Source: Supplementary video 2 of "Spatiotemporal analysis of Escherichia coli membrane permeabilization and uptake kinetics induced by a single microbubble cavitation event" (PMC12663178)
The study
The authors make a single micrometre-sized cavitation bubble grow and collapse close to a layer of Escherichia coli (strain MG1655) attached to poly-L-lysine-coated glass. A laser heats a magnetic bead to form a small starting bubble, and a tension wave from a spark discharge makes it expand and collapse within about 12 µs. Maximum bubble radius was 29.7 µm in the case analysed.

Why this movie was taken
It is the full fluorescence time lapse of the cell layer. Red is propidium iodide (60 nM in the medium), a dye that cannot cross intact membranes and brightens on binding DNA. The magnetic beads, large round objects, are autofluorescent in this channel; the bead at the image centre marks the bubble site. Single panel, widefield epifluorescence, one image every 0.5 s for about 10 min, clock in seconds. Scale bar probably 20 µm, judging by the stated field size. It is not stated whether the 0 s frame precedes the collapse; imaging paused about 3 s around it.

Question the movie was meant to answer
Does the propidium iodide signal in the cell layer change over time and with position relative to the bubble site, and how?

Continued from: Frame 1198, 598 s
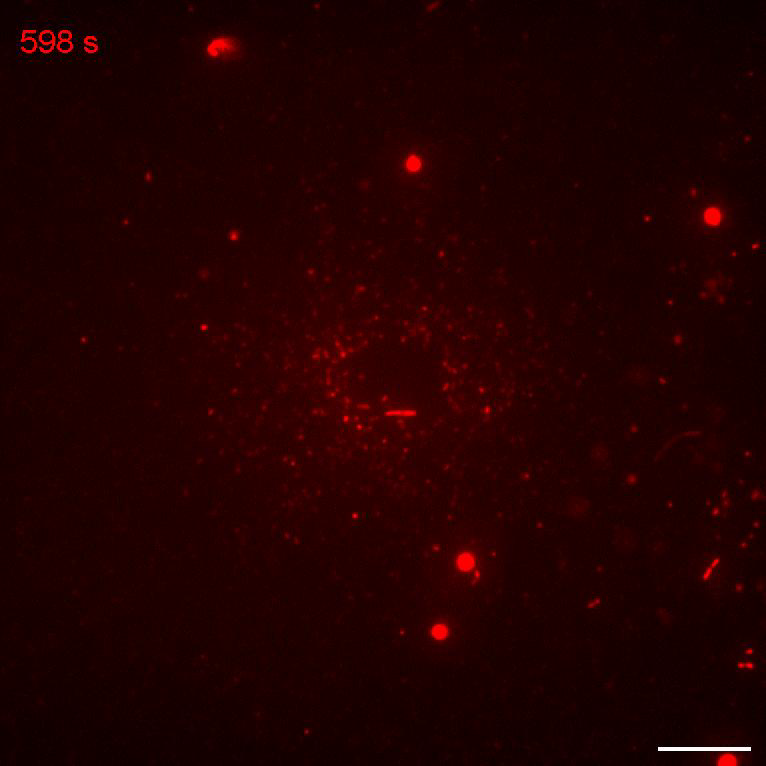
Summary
The *E. coli* envelope normally keeps propidium away from DNA, so intact cells stay dark. At 0 s only a few distant rods and a filament are clearly stained. By 1 s the central bead is gone, so the collapse has almost certainly happened, yet no clear new staining appears by 2 s. Over the next minute propidium accumulates around the site. Microseconds of mechanical stress therefore probably left lasting breaches, with staining paced by slow dye delivery, entry and binding.

Two injured populations separate. Attached cells keep their positions. Those next to the site stain first and are close to a plateau by about 100–160 s, while dimmer ones 15–45 µm out keep brightening until roughly 400–460 s. Loose material, probably detached cells or released DNA, starts on the side toward which the beads had jumped, drifts back across the site and leaves on the other. Some of it settles 65–85 µm away, where spots appear in single steps. As it clears, a dark gap appears where the authors' high-speed recording shows the dense layer stripped bare at the collapse. The attached cells show no evident resealing to 598 s.

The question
Yes: propidium signal rises over minutes and depends on distance from the bubble site. Fixed spots 7–15 µm out reach half their final brightness in roughly 40 s; those 15–45 µm out take about 200–270 s and end dimmer. Attached staining surrounds a gap of about 20 by 14 µm. Its density falls from about 100 spots per 1000 µm² at 10–15 µm to about 30 near one maximum bubble radius and 10 at 40–45 µm, and almost none is found beyond 50 µm. Farther signal is mainly drifting or settled material and cells already permeable at 0 s.

Three cautions apply. Unstained cells are invisible here, so the injured fraction is unknown. A diffuse background rises across the whole field between about 50 and 380 s, so brightness must be read above it. The distant rods lose about 30% and the filament more than half of their signal by the end, probably by bleaching, so plateaus may hide slow continued uptake.

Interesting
1. Staining farther from the site is slower as well as sparser. Smaller or fewer breaches could admit dye more slowly, or weakened envelopes could fail with a delay. Individual distant spots mostly climb gradually, which fits slow entry better than sudden rupture, but confidence is moderate. Adding the dye at different times after collapse would separate these, because slow entry predicts that distant cells are already leaky at once.

2. One rod about 7 µm from the site stains first toward one end, then along about 6 µm by 222–297 s. Dye might enter through a local breach, or two nucleoids might stain at different rates. Confidence is low: this is one cell, and tilt could contribute. Membrane and DNA labels with faster imaging in many cells would help.

3. Most new fixed spots are shorter and dimmer than the old permeable rods. They could be condensed nucleoids, fragments or cells that lost DNA, or scarce dye may be shared among many chromosomes. The difference is clear, its cause uncertain. More propidium, a second DNA dye, membrane labelling and DNase would separate these possibilities.

